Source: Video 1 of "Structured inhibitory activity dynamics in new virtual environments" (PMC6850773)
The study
The authors use two-photon calcium imaging in dorsal CA1 of head-fixed mice running on a floating ball for water rewards at alternating ends of a virtual track. They ask how somatostatin- and parvalbumin-expressing interneurons behave when the visual world changes but the task stays the same.

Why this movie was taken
It shows raw fluorescence from one field of somatostatin interneurons (SOM-Cre mouse, Cre-dependent AAV GCaMP6f; brighter when calcium rises, used as a proxy for neuronal activity) on the first day of exposure to the new world. The protocol is about 7 min in a familiar world (Fam), an instantaneous switch to a new world for 14 min (marked 'New World' in the movie), then about 7 min back in the familiar world (Fam′). Single grayscale panel, about 170 x 90 µm. Frames are binned to 2 s and played at 57.9x; the original recording is 29.8 min. About half of the file's frames are repeats. No clock is mentioned.

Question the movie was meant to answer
Does the calcium signal of individual somatostatin interneurons differ between familiar and new virtual worlds, and if so, how and in which cells?

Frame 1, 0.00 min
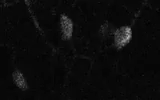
These are somatostatin interneurons of dorsal CA1, seen as three clear GCaMP6f-filled cell bodies, a fourth dim one beside the brightest, and thin processes, probably dendrites, crossing the field. From other work, most such cells sit in stratum oriens. Local pyramidal cells excite them, and they return GABA onto pyramidal dendrites; the O-LM type targets the distal tuft, where entorhinal input arrives. They therefore help set how strongly dendrites respond, burst and undergo plasticity. Running often raises their firing, partly through cholinergic and glutamatergic drive from the septum. When they fire, calcium enters through voltage-gated channels and GCaMP6f brightens, lagging and smoothing the spikes.

The experiment will swap the visual world while the task stays the same, asking whether this dendritic inhibition shifts with novelty, and whether every cell shifts alike.

By protocol the mouse is now in the familiar world, so this is the baseline. The cells already differ: the large soma with a process leaving its upper end is brightest, the two elongated somata are intermediate, and their neighbour is barely visible. One frame cannot show whether that reflects activity, indicator expression or depth in the focal plane, so each cell should be compared with itself over time, with running speed as a possible confound.

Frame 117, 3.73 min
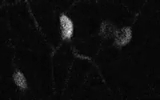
Still in the familiar world by protocol, these interneurons fire in repeated bouts rather than holding a steady baseline. The large soma rises to three to five times its resting level about every 15-20 s, some 14 times so far. Its faint neighbour and the distant lower-left cell brighten with it or one to two samples (about 4-8 s) later, and all three fall together between bouts, as at 0.64 and 3.53 min. Its lead at the start was therefore one such bout, not only expression or depth.

The upper elongated cell follows its own slower course: it peaks at 1.61 min, sinks to about a quarter of that near 2.06, and is high again from about 3.0 to its maximum at 3.73. The two branches leaving its lower pole brighten with it, as expected if spikes back-propagate into its dendrites and open calcium channels there. A process from another, unseen cell body reaches the left branch, so some signal there may not be its own.

SOM inhibition here is thus partly shared and partly private. The shared bouts probably follow the mouse's laps between rewarded track ends, through running or reward, but neither is shown. Any novelty effect must outlast this seconds-scale cycle.

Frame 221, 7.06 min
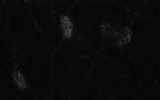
The upper elongated interneuron has just lost more than half its calcium, shortly before the scheduled switch at about 7 min, with no "New World" mark yet. It was high, with dips, until 6.74 min, fell within two samples by 6.87, and is now at its dimmest in this interval, with its lower branches nearly gone, as expected if fewer spikes invade the dendrites.

The large and lower-left somata are dim too, but at the level they reach between bouts. Through this interval they and the neighbour kept firing in bouts every 15-20 s, with lulls such as 4.30 min ending within about 4-8 s. The large soma's bouts have weakened since about 6.1 min, to roughly half their earlier height, and the unseen cell's process has faded as well.

Novelty cannot explain a decline that starts about 25 s before the switch. The mouse may be slowing or losing engagement, which would lower septal or pyramidal drive, but running is not shown. The upper cell also sank this low near 2.06 min and recovered within about 20 s. A decline already under way will make the effect of the switch harder to isolate.

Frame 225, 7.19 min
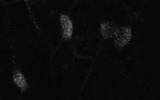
The interneurons fire one more shared bout, ending the low-calcium state within about 4 s. The lower-left soma doubles by 7.13 min and holds that level; the large soma also doubles by 7.13 but is already falling at 7.19, when its faint neighbour reaches its peak. Fine branches below the upper cell and a process from another, unseen cell body become clearer.

The upper elongated cell rises too, but only to a little over half the level it held before 6.8 min, so its earlier decline is not undone. The recovery is therefore complete for the bout-firing cells and partial for this one.

A seconds-long rise fits renewed spiking, which GCaMP6f can follow. The drive is probably common, such as resumed running engaging septal or pyramidal input, with private inputs setting the small differences in timing. No "New World" mark is visible yet, so the upper cell enters the switch already weakened.

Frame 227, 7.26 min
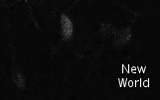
The switch has come: "New World" is now marked, and within about 4 s of the last sample three SOM interneurons drop to the level they reach between bouts. The lower-left soma loses about three quarters of its signal, the large soma and its neighbour about half or more, while the upper elongated cell dims only slightly, with its lower branches weaker. GCaMP6f decays fast enough for this to reflect a sudden drop in spiking.

Bouts in the familiar world ended just as abruptly and about as low, so this first image cannot separate a response to novelty from the ordinary end of the bout seen at 7.13-7.19 min. If novelty is acting, possible causes are inhibition from VIP interneurons, which are known to target SOM cells including O-LM cells (PMC6261953), less excitation, or a startled mouse slowing down. Weaker SOM firing would leave pyramidal dendrites less inhibited, which could favour plasticity as a new map forms. The test is whether the next bouts, due within about 20 s, fail to appear.

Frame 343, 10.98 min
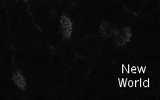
The SOM interneurons first fire once more in the new world and only then go quiet, so suppression sets in over about 30 s rather than at the switch itself. The upper elongated cell climbs to 7.58 min, reaching a level typical of its familiar-world highs, with both lower branches lit. One sample later the lower-left cell and the faint neighbour fire a full-sized bout. By 7.77 min all are low, the upper cell having lost about three quarters of its peak within some 12 s.

From then on the upper cell stays near a third of its familiar average, its lower branches barely visible. The other three show a weak shared flicker at 8.22-8.28 min and then only small ones. This outlasts every familiar lull, which lasted 12 s or less for these three, and favours a sustained suppression over a startle pause. The same fine processes remain recognisable, which argues against a change of focal plane, and the speed of the fall argues against bleaching.

The delay suggests that the mouse must first experience the new track, or that a slower signal builds up. VIP-cell inhibition is a good candidate; reduced excitation or slower running remain possible. Pyramidal dendrites are probably less restrained while a new map forms.

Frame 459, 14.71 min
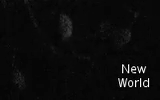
These SOM interneurons remain in the low-calcium state about seven and a half minutes after the switch, but brief bouts now break through, and some are shared. The large soma flashes at 12.78 min, its strongest signal since the switch, followed one sample later by the lower-left cell. At 13.55 and again at 13.68 the lower-left cell reaches its average familiar bout height for a single sample each time, with the faint neighbour and a thin process below it brightening alongside; a weaker joint event follows at 14.45. The upper elongated cell takes almost no part, rising only slightly around 14.07.

The coupling between the lower-left cell and the neighbour therefore survives suppression, so they probably still share an excitatory input that is occasionally strong enough to make both fire. What has changed is how often: several bouts in nearly four minutes instead of about three a minute.

A state this long fits continuing novelty signals better than startle. Other CA1 work found SOM activity reduced in novel virtual environments (PMC10808551), and O-LM activity reduced even at matched running speed (PMC12606138), so weaker dendritic inhibition could still be favouring plasticity here. Running in this mouse is not shown.

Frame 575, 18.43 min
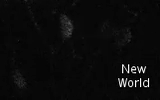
The SOM interneurons are still mostly suppressed about 11 minutes into the new world, with isolated calcium rises that stay small and last one to a few samples. The lower-left cell flickers at 14.84 and 15.41 min, and together with the faint neighbour at 16.57, when a thin process below the neighbour becomes visible, probably because spiking spread into a dendrite. The pair rise again around 17.53-17.66. The large soma flashes alone at 16.76 and is back to its floor in the next sample. The upper elongated cell swells slightly and more slowly at 17.15-17.28 and 18.24-18.43, by about a third, far below its familiar range.

These cells therefore remain excitable and are not simply bleached: probably their drive is reduced or their inhibition raised, and strong input can still overcome it. The lower-left cell and its partner often answer together, while the large soma and the upper cell have their own moments, as in the familiar world but much weaker. No rise is sustained or shared by all four, so there is no clear sign yet that familiarity is restoring dendritic inhibition. The return to Fam′ remains the main test.

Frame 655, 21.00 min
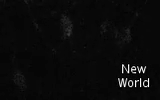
The SOM interneurons end the new-world period still suppressed: nearly 14 minutes after the switch, all four cells are faint together, and this first exposure has not brought the group back toward its familiar-world calcium level. One brief shared bout breaks through at 20.23 min, when the lower-left cell roughly doubles and the neighbour and large soma rise with it; one sample later all three are back down.

The upper elongated cell again swells gently on its own, at 19.78-19.85 and 20.62-20.74 min, before falling to one of its lowest levels at 21.00, with almost no signal in its lower branches. Its average has not declined through the new world, so bleaching does not explain its dimness. The large soma's floor, in contrast, has slid by a few per cent per minute, which could be slow bleaching, a slight drift or deepening suppression.

Pyramidal dendrites have therefore probably had weakened SOM inhibition for most of this period, a long window for plasticity. Slower running could contribute; a clear recovery in Fam′ would argue strongly against bleaching.

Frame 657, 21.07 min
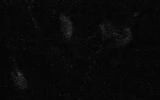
The familiar world is back, with the "New World" mark gone by 21.03 min, but the SOM interneurons have not clearly recovered in the first 2-4 s. All four cells remain near their late new-world level: the large soma and its neighbour look slightly fuller and the lower-left cell slightly clearer, while the upper elongated cell is no brighter and its lower branches stay almost invisible. These differences are within the earlier flicker.

GCaMP6f rises in well under a second with strong spiking, so indicator lag alone does not explain the missing rebound. The suppression itself took about 30 s to settle after the first switch, so a delay here is no surprise, and the next bout of the familiar rhythm may simply not be due. Probably the mouse must first recognise the world or resume running, or neuromodulatory or VIP-mediated inhibition must subside. Pyramidal dendrites would then still be weakly inhibited. Slow bleaching is not excluded; recovery over the coming seconds to minutes would argue against it.

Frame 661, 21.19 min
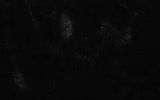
About 10 s after the familiar world returned, the SOM interneurons are still in their low-calcium state, with no shared rebound. The upper elongated cell looks at most slightly fuller, and a thin curved process below it, possibly one of its dendrites, becomes clearer by 21.19 min. Meanwhile the lower-left cell, the large soma and its neighbour are a little fainter than at 21.07 min. These small, opposing changes are within the earlier flicker, and a slight focal shift could expose the process, so they are not good evidence of renewed spiking.

Ten seconds without a bout is not yet unusual: lulls of up to about 12 s separated the bouts in the first familiar period. The upper cell is the better guide, because it then rarely fell this low, and it is still near a quarter of its familiar average. Lingering neuromodulation, continued VIP-cell inhibition or a mouse still running slowly would all fit. Bleaching or slow focal drift remains possible until the cells either recover or stay dim over the coming minutes.

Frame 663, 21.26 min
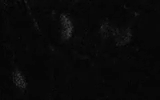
The SOM interneurons remain largely in their low-calcium state about 14 s after the familiar world returned, although two now show a hint of recovery. The lower-left soma is modestly brighter than 4 s ago and the large soma is fuller, while the upper elongated cell and the faint neighbour barely change. Renewed spiking in the first two could explain this, perhaps as excitation returns or VIP-cell inhibition eases, but the rise is still within the flicker seen in the new world and is not shared by the group.

The curved process below the upper cell fades again although that soma does not dim, so its brief clarity was more likely a small focal shift or noise than dendritic calcium. The lower-left cell's slight rise argues against bleaching as its only limit, but does not show that familiarity has restored inhibition onto pyramidal dendrites. That would need a sustained rise, especially in the upper cell, over the coming minutes.

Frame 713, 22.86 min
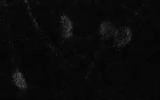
The SOM interneurons escape the low-calcium state, starting about 18 s after the familiar world returned. At 21.32 min the large soma trebles in one sample, with the process at its upper end, and the lower-left cell rises with it; the unseen cell's process brightens at 21.39 and the faint neighbour joins by 21.52. Bouts then recur: the large soma is bright again at 21.52, 21.84, 22.16 and 22.48 min, each time with or just before the lower-left cell. The rhythm of the first familiar period has returned, at roughly half to two thirds of its former height.

The upper elongated cell follows later and on its own course, leaving its new-world range at about 21.7 min, reaching a first peak at 21.84 and a higher one at 22.67 with its lower branches visible, then falling back by 22.86.

These rises exceed nearly all new-world flickers, so bleaching cannot explain most of the earlier dimness. Probably excitation is returning or VIP-cell inhibition easing, with two kinds of input: one shared by the bout-firing cells, one driving the upper cell. Inhibition of pyramidal dendrites may therefore be returning in pulses. Resumed running remains possible.

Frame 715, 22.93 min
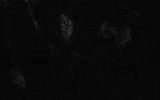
The SOM interneurons drop back together within about 4 s, so the recovery in the familiar world is still easily interrupted. The lower-left soma, among the brightest just before, loses most of its signal; the large soma and its neighbour also dim, while the upper elongated cell dims less and is now the brightest. GCaMP6f decays fast enough for this to be a pause in spiking after a bout, and the unequal losses again suggest a shared change acting on cells with different private inputs.

This dip comes without any change of world, like those in the first familiar period, so novelty is not needed to explain it. A running pause or brief loss of pyramidal or septal drive is more likely, though running is not shown. A small focal shift may contribute, because the thin process below the paired somata also disappears. Inhibition of pyramidal dendrites has probably weakened again for the moment; a rebound within seconds would mark this as an ordinary familiar-world fluctuation.

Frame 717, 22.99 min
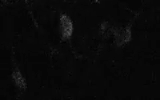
The SOM interneurons begin to rebound within about 4 s, so the last dip now looks like an ordinary familiar-world fluctuation rather than a return to lasting suppression. The upper elongated cell leads: its soma is clearly brighter at 22.99 min, up by about half. The lower-left cell also regains some signal. The large soma recovers only weakly, mainly along one side, with the process at its upper end clearer, and its faint neighbour does not clearly rise.

A rise this fast fits renewed spiking, probably as pyramidal or septal drive returns, with private inputs deciding how strongly each cell responds. The process from the unseen cell fades as the upper soma brightens, which argues against a uniform gain in signal but could reflect a small focal shift. Taken alone, the upper cell's present level was also touched in its brief new-world swells, so this one rise is suggestive; the higher peaks of the past minute are the stronger sign of recovery. Inhibition onto pyramidal dendrites is probably returning in bouts, although resumed running could produce the same pattern.

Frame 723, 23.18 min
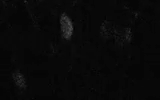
The SOM interneurons complete a short bout of activity and then fall quiet again, all within about 11 s. The large soma, which lagged in the last note, joins strongly by 23.06 min together with its faint neighbour, but has lost about half of that signal in the next sample, some 4 s later. Just then the upper elongated cell reaches its peak, with a branch below it visible, while the neighbour stays full. By 23.18 the large soma and neighbour are almost dark, the lower-left cell is dimmer, and the upper cell, though reduced, remains the brightest.

The staggered peaks and unequal losses fit shared drive, probably pyramidal or septal, shaped by private inputs. The process from the unseen cell also rises and fades with the bout, which supports a network-wide component, although the large soma's changing outline means focus may contribute.

Inhibition of pyramidal dendrites is therefore probably returning in pulses lasting seconds. Stop-and-start running could pace them, so the familiar world has restored responsiveness more clearly than a steady level.

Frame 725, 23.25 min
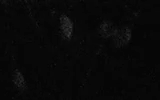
The SOM interneurons sink deeper into the pause that ended the last bout, and the upper elongated cell, the last to hold its calcium, now gives up nearly all of what was left. It falls by more than a third in one sample to its new-world level, though it is still the brightest cell. The lower-left cell also fades a little, while the large soma stays weak.

The upper cell has declined in two steps over roughly 8 s since its peak, slower than the few hundred milliseconds in which GCaMP6f itself decays (about 200 ms in PMC6593119). Its firing therefore probably tapered as its drive fell. The faint neighbour instead looks slightly fuller, as a rim around a darker centre, probably cytoplasm around a nucleus that excludes the indicator. That could be weak private activity or a slight focal shift.

Inhibition of pyramidal dendrites is probably low again. So brief a lull cannot be told from the new-world state by brightness alone; only its duration will tell.

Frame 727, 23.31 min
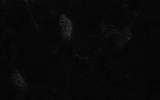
The SOM interneurons stay in their pause, with no shared rebound about 8 s after the last bout ended. The upper elongated cell holds the low level it had just reached, so its decline has levelled off, and the large soma remains weak. The lower-left cell does not change beyond its usual flicker.

Only the faint neighbour changes noticeably: it loses the fuller rim it showed 4 s ago. Calcium could clear that fast after a few spikes, but a thin process below the upper cell becomes visible at the same time without that soma brightening, as happened near 21.19 min. A small focal shift therefore explains both at least as well, and weakens the idea of private activity in the neighbour.

This lull already outlasts the one at 22.93 min, which was lifting in the next sample. Shared excitation is probably still low, perhaps because the mouse has paused, leaving pyramidal dendrites weakly inhibited, but it is far too short to suggest a return to the minutes-long new-world suppression.

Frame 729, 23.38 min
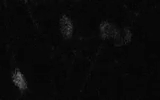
The pause ends with a new bout, led this time by the lower-left SOM interneuron. Its soma brightens about fourfold in one sample, within some 4 s, and at 23.38 min is the brightest cell in the field. A rise this large and fast fits a burst of spiking. The faint neighbour brightens with it, more than threefold, with the thin process below it visible, as at 16.57 min, so spiking has probably reached that dendrite. The upper elongated cell, which led the rebound at 22.99 min, does not rise, and the large soma stays weak, mostly a faint rim.

Leadership thus differs from bout to bout, while the lower-left cell and the neighbour, though far apart, again act together. That suggests an input shared by these two, probably pyramidal or septal, and a different one for the upper cell. The curved process below the upper cell fades at the same time, so a small focal shift could add to the neighbour's change, but it would not explain a fourfold rise in a distant soma.

The lull lasted only about 12 s, which marks it as an ordinary pause. Inhibition of pyramidal dendrites is probably returning in pulses, perhaps paced by running.

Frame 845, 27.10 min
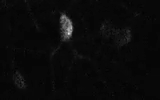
The familiar-world pattern re-forms: the upper elongated SOM interneuron recovers well beyond its new-world level in slow waves, while the other three keep firing in shorter shared bouts. The upper cell peaks at 23.70, 24.34-24.47, 25.11, 26.33 and 27.10 min, the last being the highest since the return, and sinks between, to its new-world level at 25.88. Both branches below it reappear at the peaks and are clear at 27.10, as expected if spikes invade its dendrites.

The large soma, its neighbour and the lower-left cell fire together many times, strongly at 23.57, 23.89-23.96, 24.79 and 25.30 min; at 25.30 the process of the unseen cell flares with them. These bouts are about half to two thirds of their first familiar height.

The recovery rules out bleaching as the main cause of the new-world dimness. The apparent opposition between the upper cell and the rest comes from two rhythms that run independently: shared drive, probably pyramidal or septal and perhaps paced by laps, reaches three cells and the unseen one, while the upper cell has other inputs or belongs to another SOM subtype. Inhibition onto pyramidal dendrites is probably returning, but with different timing on the dendrites each cell targets. Running remains unmeasured.

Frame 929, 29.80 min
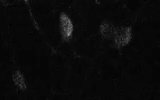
The SOM interneurons end the movie active again, each fluctuating around a level above the one it held late in the new world. The upper elongated cell stays in slow waves, high at 27.87-28.07 min, low at 28.97 and high again by 29.29. The other three keep firing in bouts: the large soma fills at 27.55 and 28.45 and again at 29.61, the lower-left cell peaks at 28.19 and 28.52, and the neighbour brightens at 29.16 and 29.35. From about 28.6 to 29.1 min all four are low for some 30 s, longer than any lull of the bout-firing cells in the first familiar period, then activity resumes.

Recovery is real but incomplete. Since 24 min the cells have averaged about half to three quarters of their first familiar level, the large soma least. A lasting aftereffect of novelty, a tiring or less engaged mouse, or slow bleaching could each hold them down.

Familiar-world activity therefore seems to be a drive shared by several cells plus private input; novelty lowered all four for minutes, largely reversibly but unequally. Probably VIP-cell inhibition or reduced excitation held them down, leaving pyramidal dendrites less inhibited. Running is unmeasured, and one field cannot settle the cause.

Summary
Somatostatin interneurons give GABA to pyramidal dendrites, limiting bursting and plasticity (from other work). Here GCaMP6f reports their calcium, a proxy for spiking. In the familiar world (0-7.2 min) the large soma, its faint neighbour and the lower-left cell fired in shared bouts about every 20 s, while the upper cell rose and fell in slower waves of its own. The upper cell had already lost about half its signal by 6.87 min, some 25 s before the switch. After the new world appeared (7.26 min) it still burst once (7.58 min), and the lower-left cell and neighbour fired a bout (7.64 min); all were low by 7.77 min and stayed low, with sparse brief breakthroughs, until 21.0 min. After the familiar world returned (21.03 min), bouts resumed within about 18 s (21.32 min) and the upper cell followed at about 40 s. Activity then lasted to the end, below its first level. Probably novelty raised VIP-cell inhibition or reduced excitation, leaving pyramidal dendrites less inhibited. Neither input, nor the dendritic effect, was imaged.

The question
Largely answered for this field. All four cells had lower calcium in the new world: after the first minute, about 0.3 of the first familiar mean in the upper cell, 0.4 in the large soma, 0.45 in the lower-left and 0.5 in the neighbour. Bouts fell from about three a minute to fewer than one in the large, lower-left and neighbour cells, then returned to about two. Recovery after 24 min was partial (0.5-0.7 of the first level). The return argues against bleaching as the main cause, though the large soma's slow decline could include some. The same fine processes are recognisable in all three periods and lateral drift is negligible, which argues against a lasting focal change. What remains open is running speed, the decline that began before the switch, and whether one animal and one switch each way generalise. In other work O-LM activity fell in novelty even at matched speed (PMC12606138), and CA1 SOM activity fell in novel virtual tracks (PMC10808551).

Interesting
1. The cells fall into two patterns. The large, lower-left and neighbour cells share bouts, as does an unseen cell's process (correlations 0.4-0.7 in the familiar world), while the upper cell is nearly independent of them, cycling about every 40 s. The bouts may follow laps or rewards; the upper cell may be another subtype. Confidence is high for the pattern, low for the cause. Test: align traces to running, position and reward, then identify the cells by post hoc markers and axon targets.

2. Neither change was immediate: suppression settled about 30 s after the switch (7.77 min), and release took about 18 s for the large and lower-left cells and 40 s for the upper cell (21.32, 21.71 min). The mouse may need to run part of a lap to detect the change, or neuromodulation and VIP activity may build and fade over seconds. Confidence is moderate to low, with one switch each way. Test: repeat switches with speed matched while imaging VIP cells and acetylcholine.

3. Breakthroughs in the new world often came jointly in the lower-left cell and the distant neighbour (13.55, 13.68, 14.45, 20.23 min), whose coupling persisted (correlation about 0.6) while the lower-left cell's link to the unseen process vanished. A shared input, perhaps from a few newly formed place cells, may still reach this pair. Confidence is moderate for the coupling, low for the source. Test: image pyramidal cells alongside and repeat over days.

